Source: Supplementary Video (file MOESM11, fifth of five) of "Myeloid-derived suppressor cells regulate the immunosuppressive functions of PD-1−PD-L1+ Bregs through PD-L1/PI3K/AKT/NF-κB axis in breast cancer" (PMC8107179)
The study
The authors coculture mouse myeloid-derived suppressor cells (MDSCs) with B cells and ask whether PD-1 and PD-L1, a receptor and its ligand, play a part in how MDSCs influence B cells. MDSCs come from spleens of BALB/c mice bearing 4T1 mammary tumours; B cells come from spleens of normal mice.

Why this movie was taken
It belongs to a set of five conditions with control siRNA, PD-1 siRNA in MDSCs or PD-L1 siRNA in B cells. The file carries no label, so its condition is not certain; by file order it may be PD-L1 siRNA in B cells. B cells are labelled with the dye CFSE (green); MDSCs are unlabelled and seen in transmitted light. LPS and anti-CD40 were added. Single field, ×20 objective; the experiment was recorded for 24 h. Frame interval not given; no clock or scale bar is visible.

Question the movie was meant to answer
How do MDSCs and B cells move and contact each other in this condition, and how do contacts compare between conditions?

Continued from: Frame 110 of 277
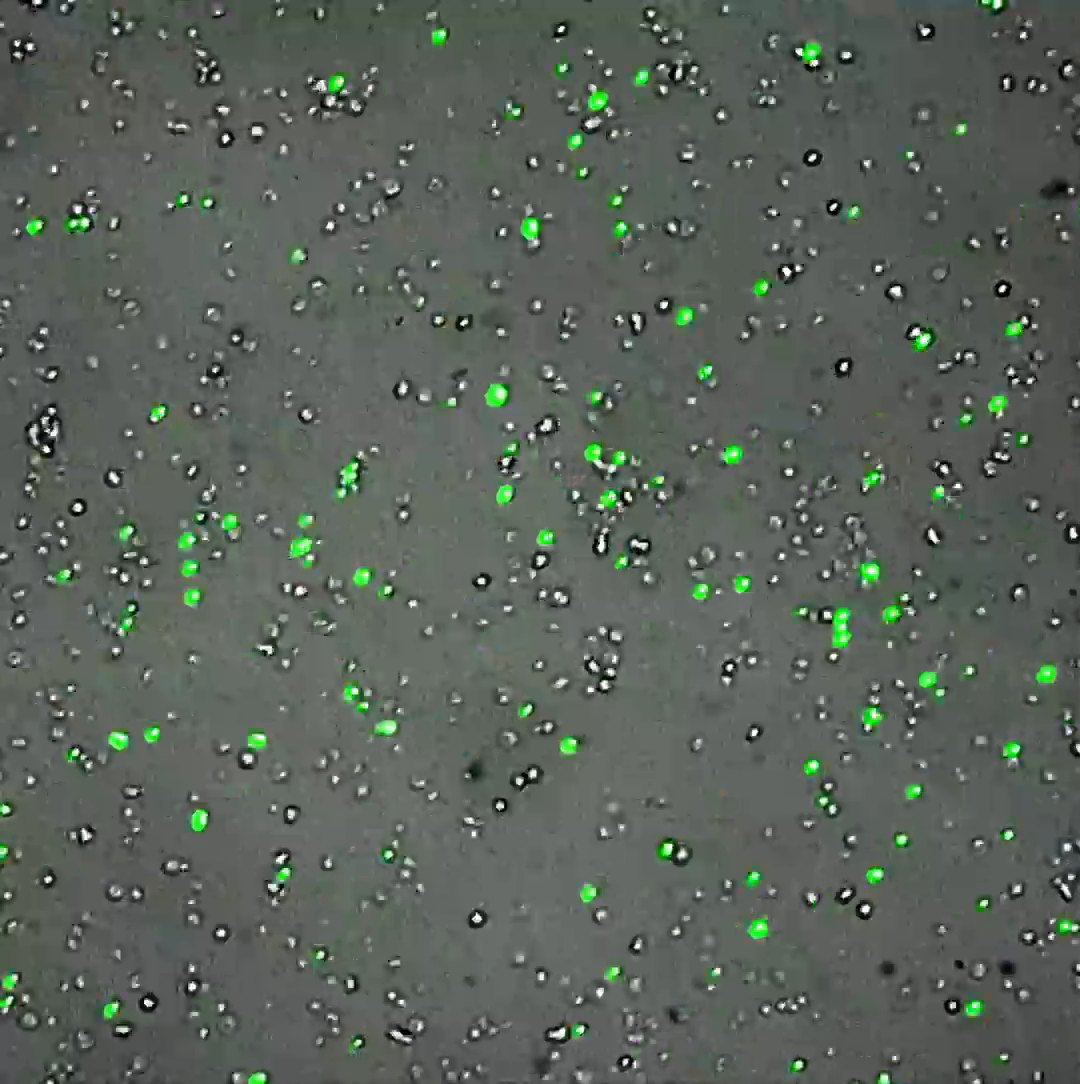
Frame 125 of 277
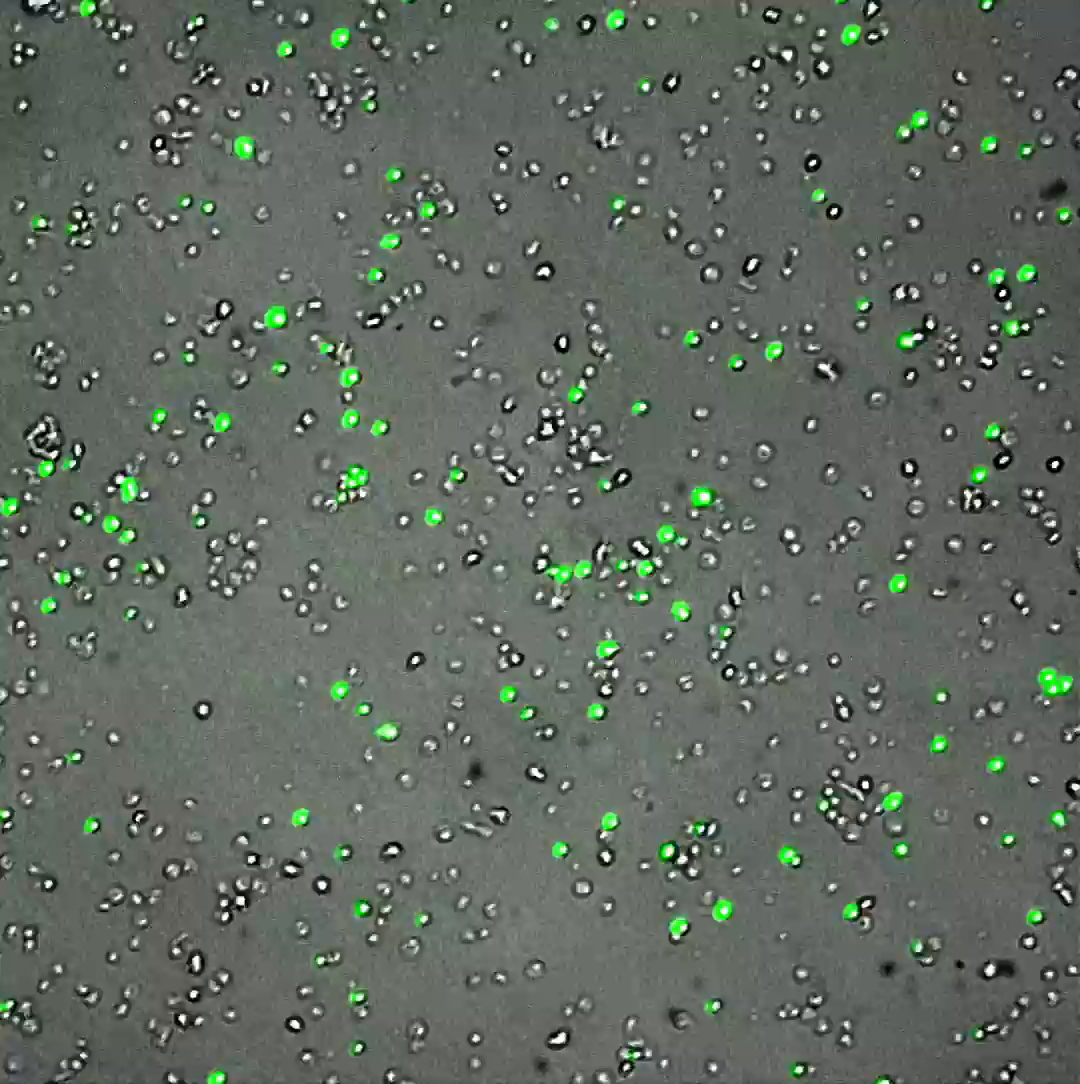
The anchored cells are still catching and releasing B cells in a stream that now runs steadily. Passing B cells cover about two to three cell diameters between successive new images, at much the same speed in the upper and lower field, so they load contacts similarly; each image is repeated two or three times in the file, which can look like pauses. More B cells are anchored in the lowest part of the field than in the highest.

Near the centre, drifting B cells, probably including the small chain that had been rotating, reach a stationary unlabelled pair and bunch beside it. Two then leave together while one seems to stay, suggesting selective MDSC–B-cell retention, although obstruction or dish adhesion could do this too.

The earlier candidate mixed contacts persist, and more unlabelled cells now surround the lower-right one. The bright B cell that detached near the right edge does not regrip there: it is swept on downstream, at first slowly and then faster, in company with unlabelled cells. The bright B cell that ends with B-cell neighbours touching it is a different one, already held farther upstream. Lasting aggregate growth and division are still not evident.

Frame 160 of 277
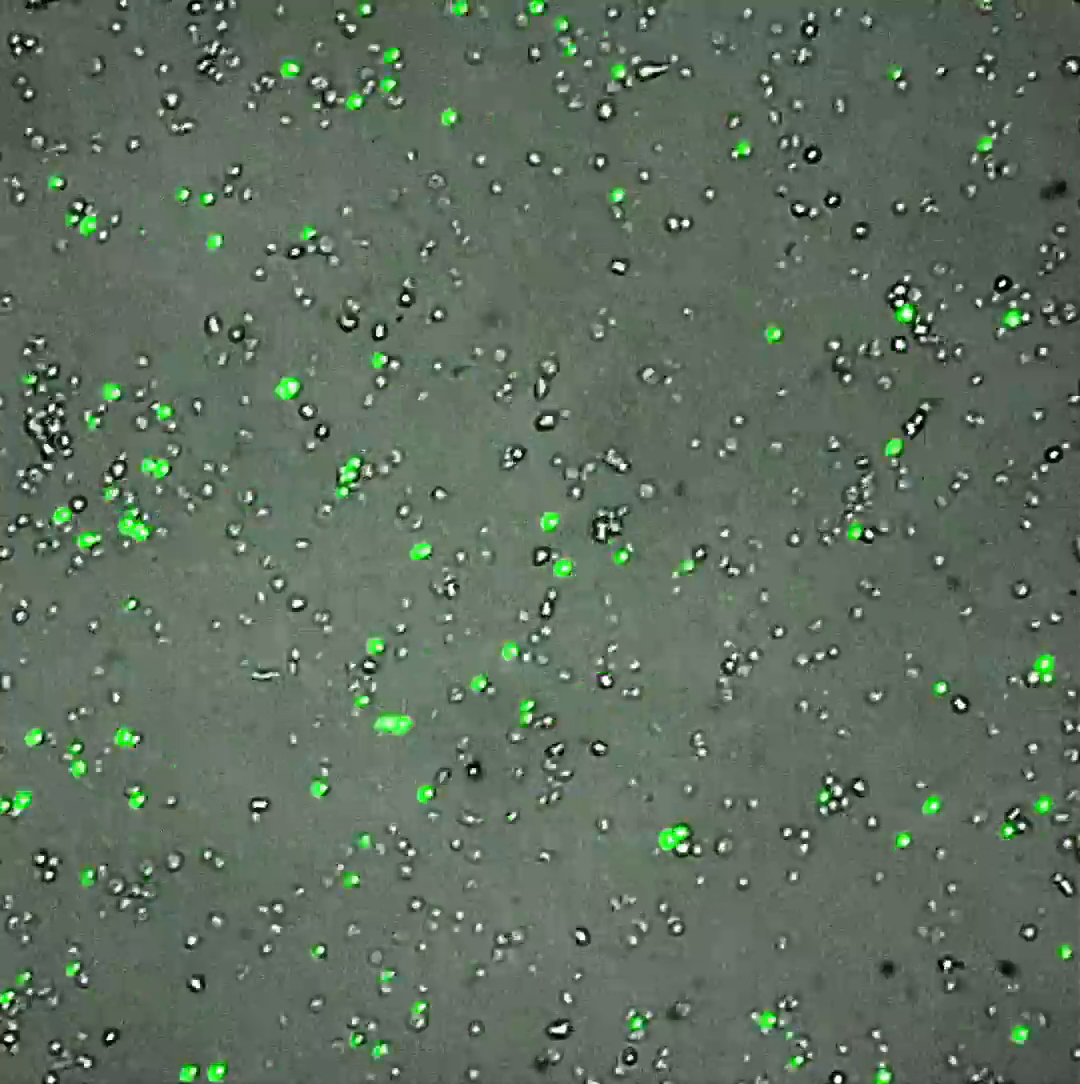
Most cells here are still carried passively, but one B cell now seems to move under its own power. In the lower right, a large bright B cell advances slowly and almost straight, at roughly a seventh of the stream's speed and partly across it. It reaches the long-held lower-right B cell just before frame 150 and then works around its side, keeping contact instead of being swept off. Amoeboid crawling fits, though a weakly gripping cell could roll this way.

Elsewhere the stream carries whole neighbourhoods, so travelling together is poor evidence of adhesion. The B cells bunched near the centre drift to the left side as a loose group with many unlabelled companions, so the MDSC retention suggested there was probably temporary. The bright anchored B cell and its small, dim neighbour stay fixed, and late on another B cell arrives on the anchor's upstream side; this doublet is a new contact, not a division.

Both upper-right B cells keep their unlabelled neighbours. One creeps about a cell diameter relative to other anchored cells without losing them, which a rigid grip on the dish would not explain.

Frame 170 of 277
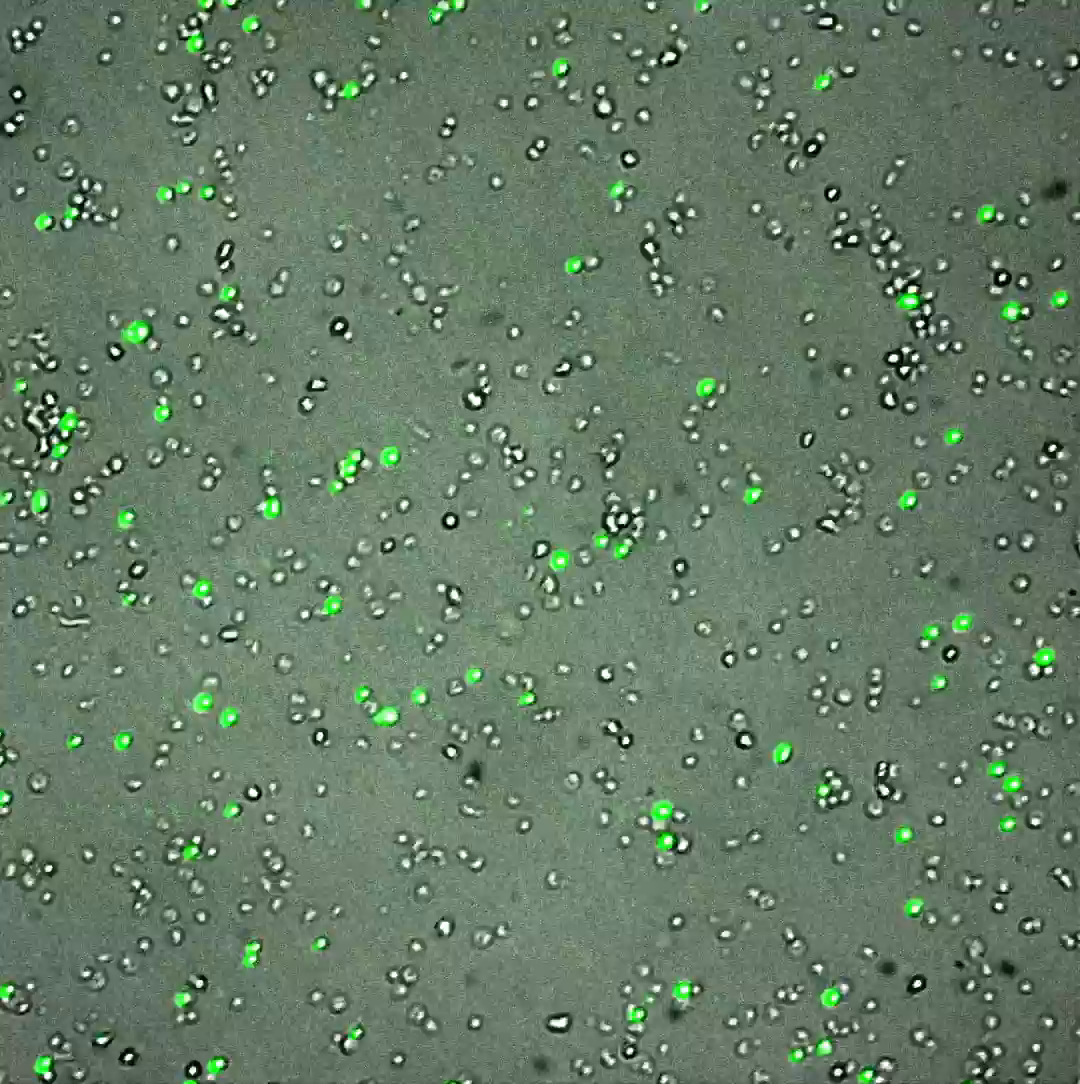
B-cell contacts formed over the last interval are now being tested, and several fail. The B cell that had pressed against the bright anchor slides around it and leaves downstream while the anchor and its dim neighbour stay put, so that doublet was probably blockage rather than B–B adhesion. The packed group on the left also opens up: one B cell keeps its place while a former neighbour drifts away.

The large, slow B cell at lower right ends its contact differently. It moves around the resident B cell from its downstream side to the cross-stream side and parts by frame 170, leaving the resident with its unlabelled neighbour. Passive release should carry it downstream, so crawling away is likelier.

Two B cells from the left group end beside the anchored unlabelled clump at the left edge, a fresh MDSC–B-cell encounter, though again delivered by flow. The two mixed contacts in the upper right persist as more unlabelled cells crowd around one of them, to about twice the average density of the field, and a B cell under the central unlabelled clump also stays. Dish grip could explain some of this persistence.

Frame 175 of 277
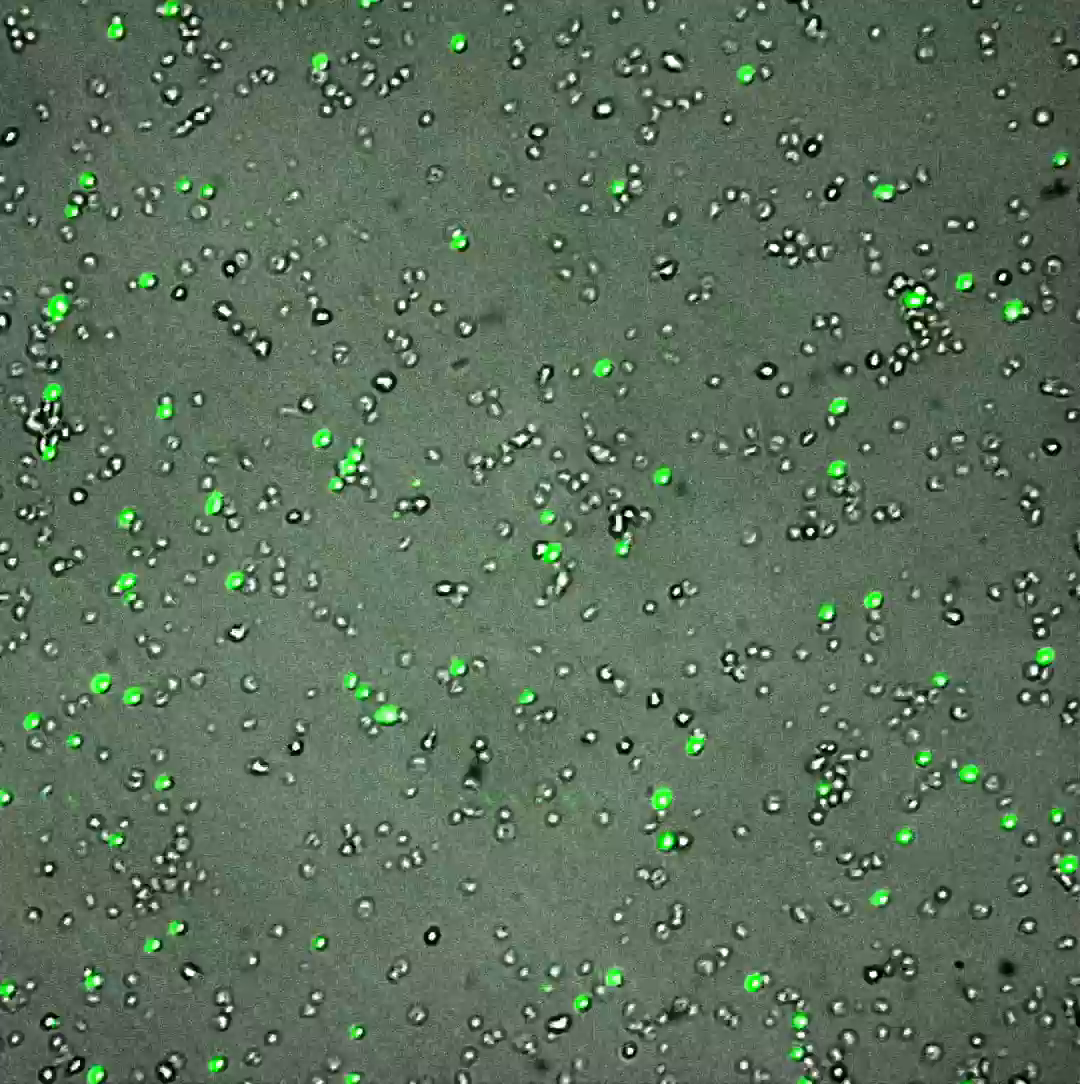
The unlabelled clump at the left edge now gives clearer evidence of B-cell retention: its two recently arrived B cells remain against it while nearby drifting cells travel several times farther. The upper one slides along the clump's edge, so the hold is probably weak and mobile. MDSC–B-cell adhesion could do this, but so could obstruction or dish grip.

The central clump keeps one B cell but loses another, showing that contact alone does not ensure capture. Both upper-right mixed contacts also persist, and a drifting B cell brushes past one without displacing it.

B–B encounters look mostly fleeting. A bright B cell meets the upper end of an anchored trio left of centre and comes away downstream, while two B cells near the right edge briefly touch and then separate. Another B cell passes the bright anchor and ends beside its dim neighbour, too recently to count as adhesion. No division or steady aggregate growth is evident.

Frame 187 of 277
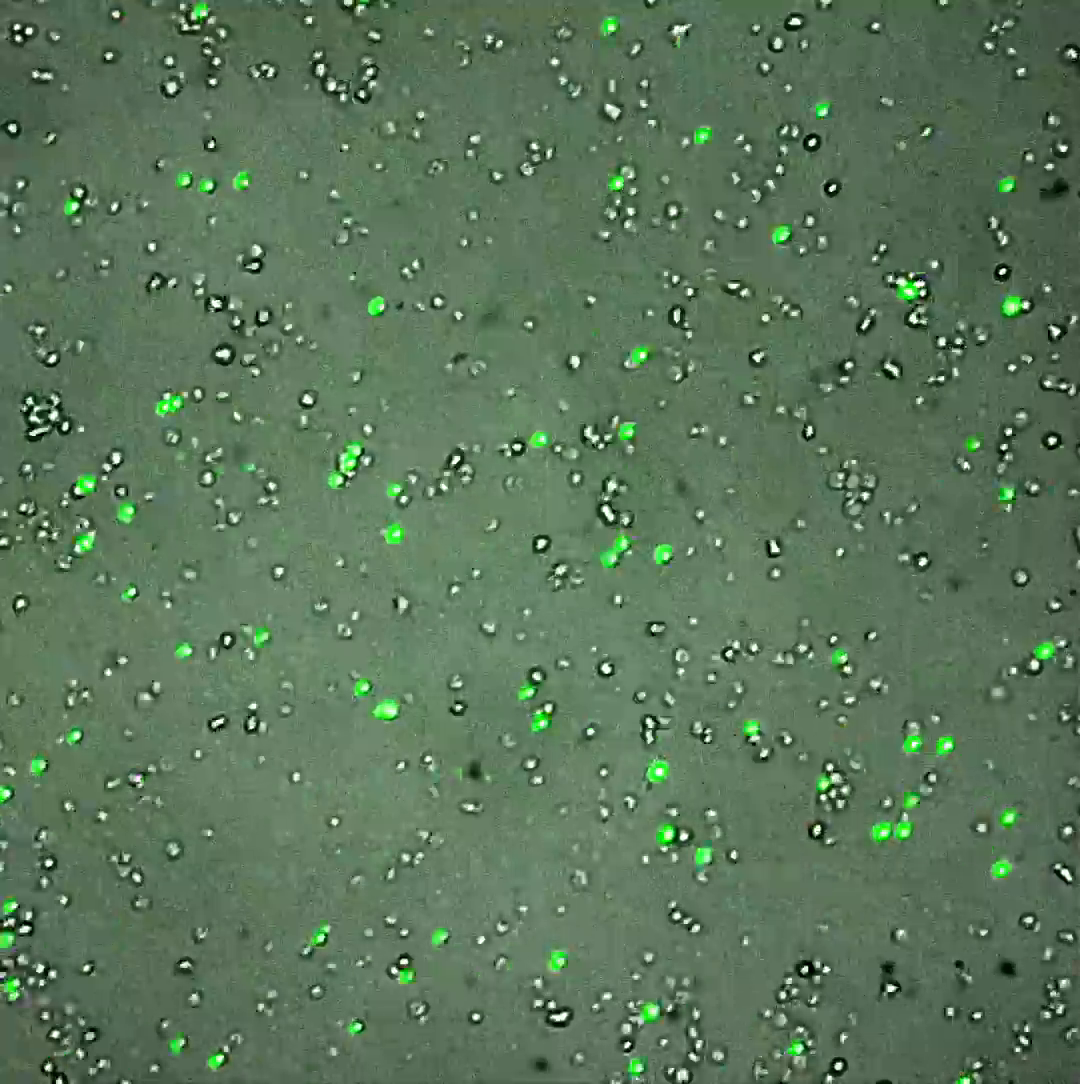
The retention suggested at the left-edge unlabelled clump has failed. Both B cells are gone partway through the interval while the clump remains, so that contact was probably temporary braking rather than durable MDSC–B-cell adhesion. The unlabelled clump at lower right keeps its small, dim B cell, but another B cell passes without being caught, and both upper-right mixed contacts again outlast the flow. Persistence seems to belong to particular cells rather than to every B cell that touches an unlabelled one.

New B–B doublets arise by arrival, not division: one drifting B cell meets the B cell beneath the central clump, and another joins a fixed B cell on the left. At lower right, a large B cell apparently slides past a stationary one and ends touching its downstream side.

The large B cell that left the lower-right pair keeps moving slowly and steadily, about a third of a cell diameter per new image, almost straight across a stream roughly seven times faster. Active crawling explains that direction better than slipping, which should carry it downstream.

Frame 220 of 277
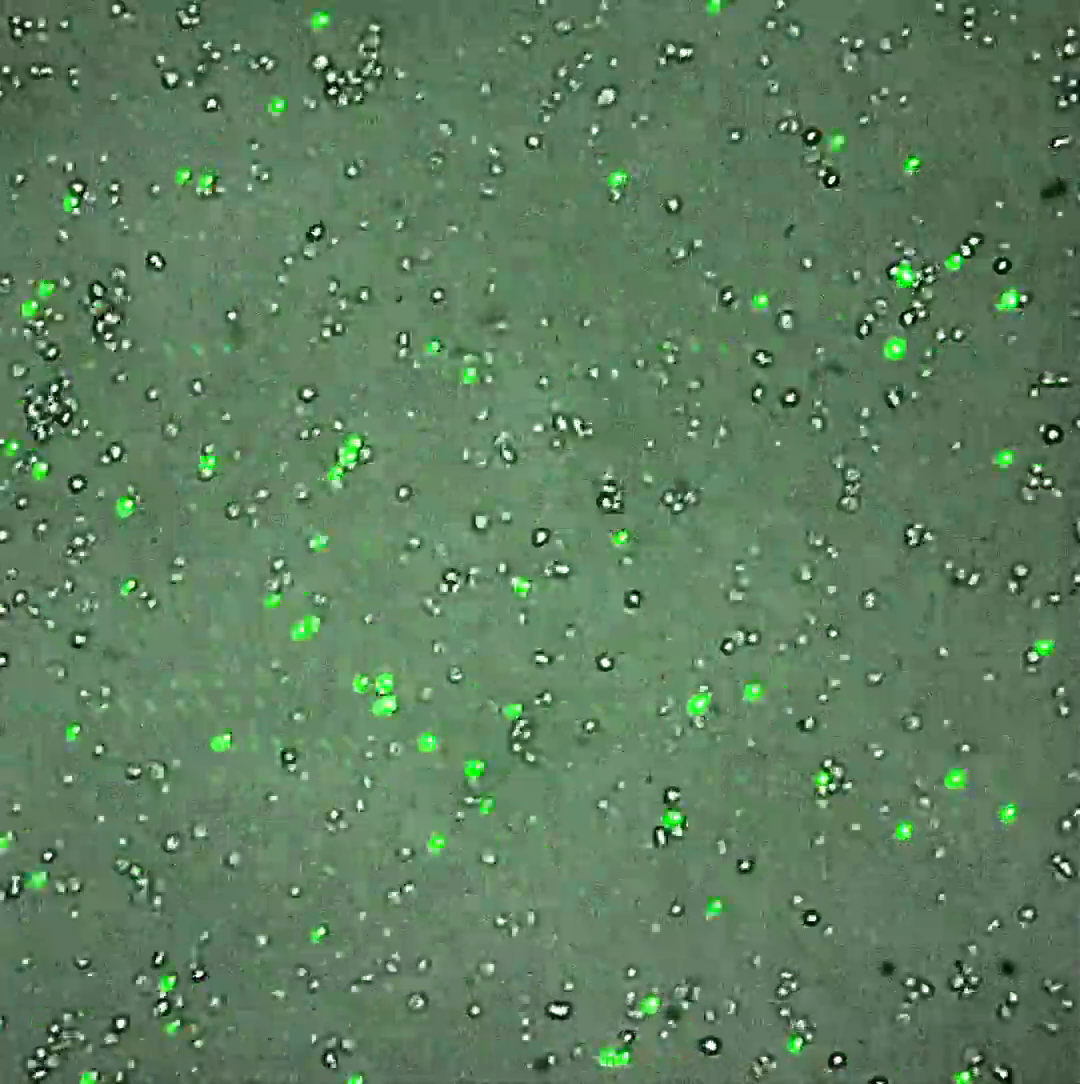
One B cell is still moving under its own power. The large bright B cell that had left the lower-right pair advances by several cell diameters, first across the leftward stream and then directly against it. Passive slipping could not do that, so amoeboid crawling now fits best; in other work mouse marginal-zone B cells migrate upstream under flow (PMC10651737), though whether this cell is one is unknown. Passing B cells overlap it briefly, and a moving unlabelled cell beneath could carry it.

Most B–B contacts still fail. The arrival under the central clump slides off, leaving the fixed cell, and the lower-right doublet separates. A B cell newly touching the bright anchor is too recent to judge.

Mixed contacts last longer. The lower-right pair followed from the start, fixed until about frame 215, now comes loose: as further unlabelled cells arrive it turns and shifts, yet the B cell keeps an unlabelled partner. That favours flexible MDSC–B-cell adhesion over shared dish grip. Both upper-right contacts and the lower-right clump's dim B cell also persist, although the crowd of unlabelled cells around one upper-right B cell thins back almost to the field's average density.

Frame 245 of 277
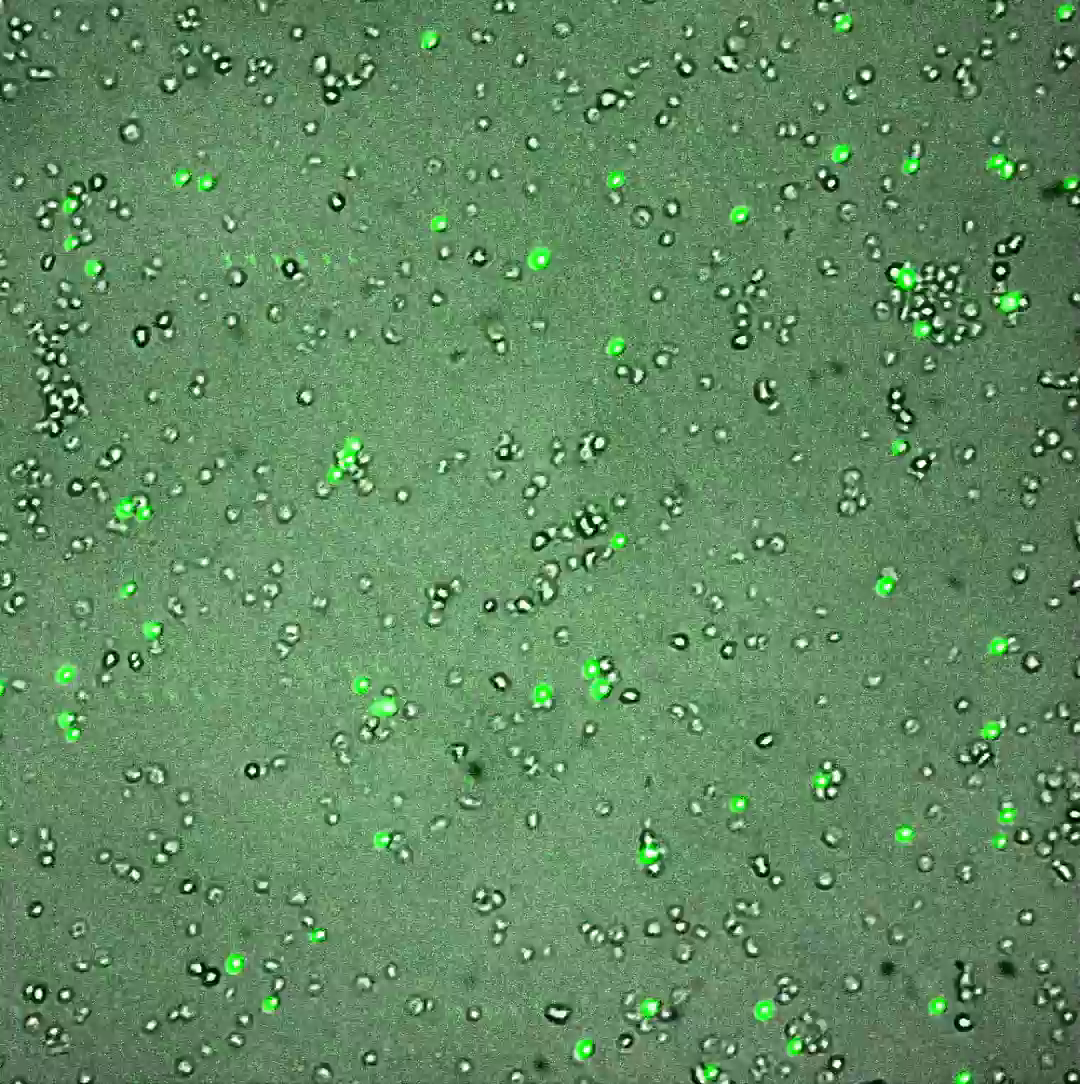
The unlabelled cells, mainly MDSCs, are again building up around one of the anchored B cells at upper right. In the second half of the interval, its few neighbours become a broad clump, about three times as dense as the field average, that tightens while the B cell stays put. The stream probably delivered these cells, with contact among them or with the B cell retaining them. MDSC–MDSC adhesion could suffice, so this need not be B-cell recruitment. A B cell that lingered nearby is no longer visible there, and another has just arrived at the clump's lower edge.

The loosened lower-right pair, now a small mixed group at lower centre, creeps slowly together, still holding its B cell. Nearby anchored cells do not share this motion, which favours real adhesion over shared dish grip, though shared drift remains possible.

The crawling B cell turns back and moves downstream in steps, pausing midway, still several times slower than the stream, and meets other B cells. It may have reversed or may be losing grip and slipping; its earlier upstream advance still needs active movement or a carrier. The bright anchor lost its latest large B-cell neighbour but kept the dim one, so B–B contacts remain selective.

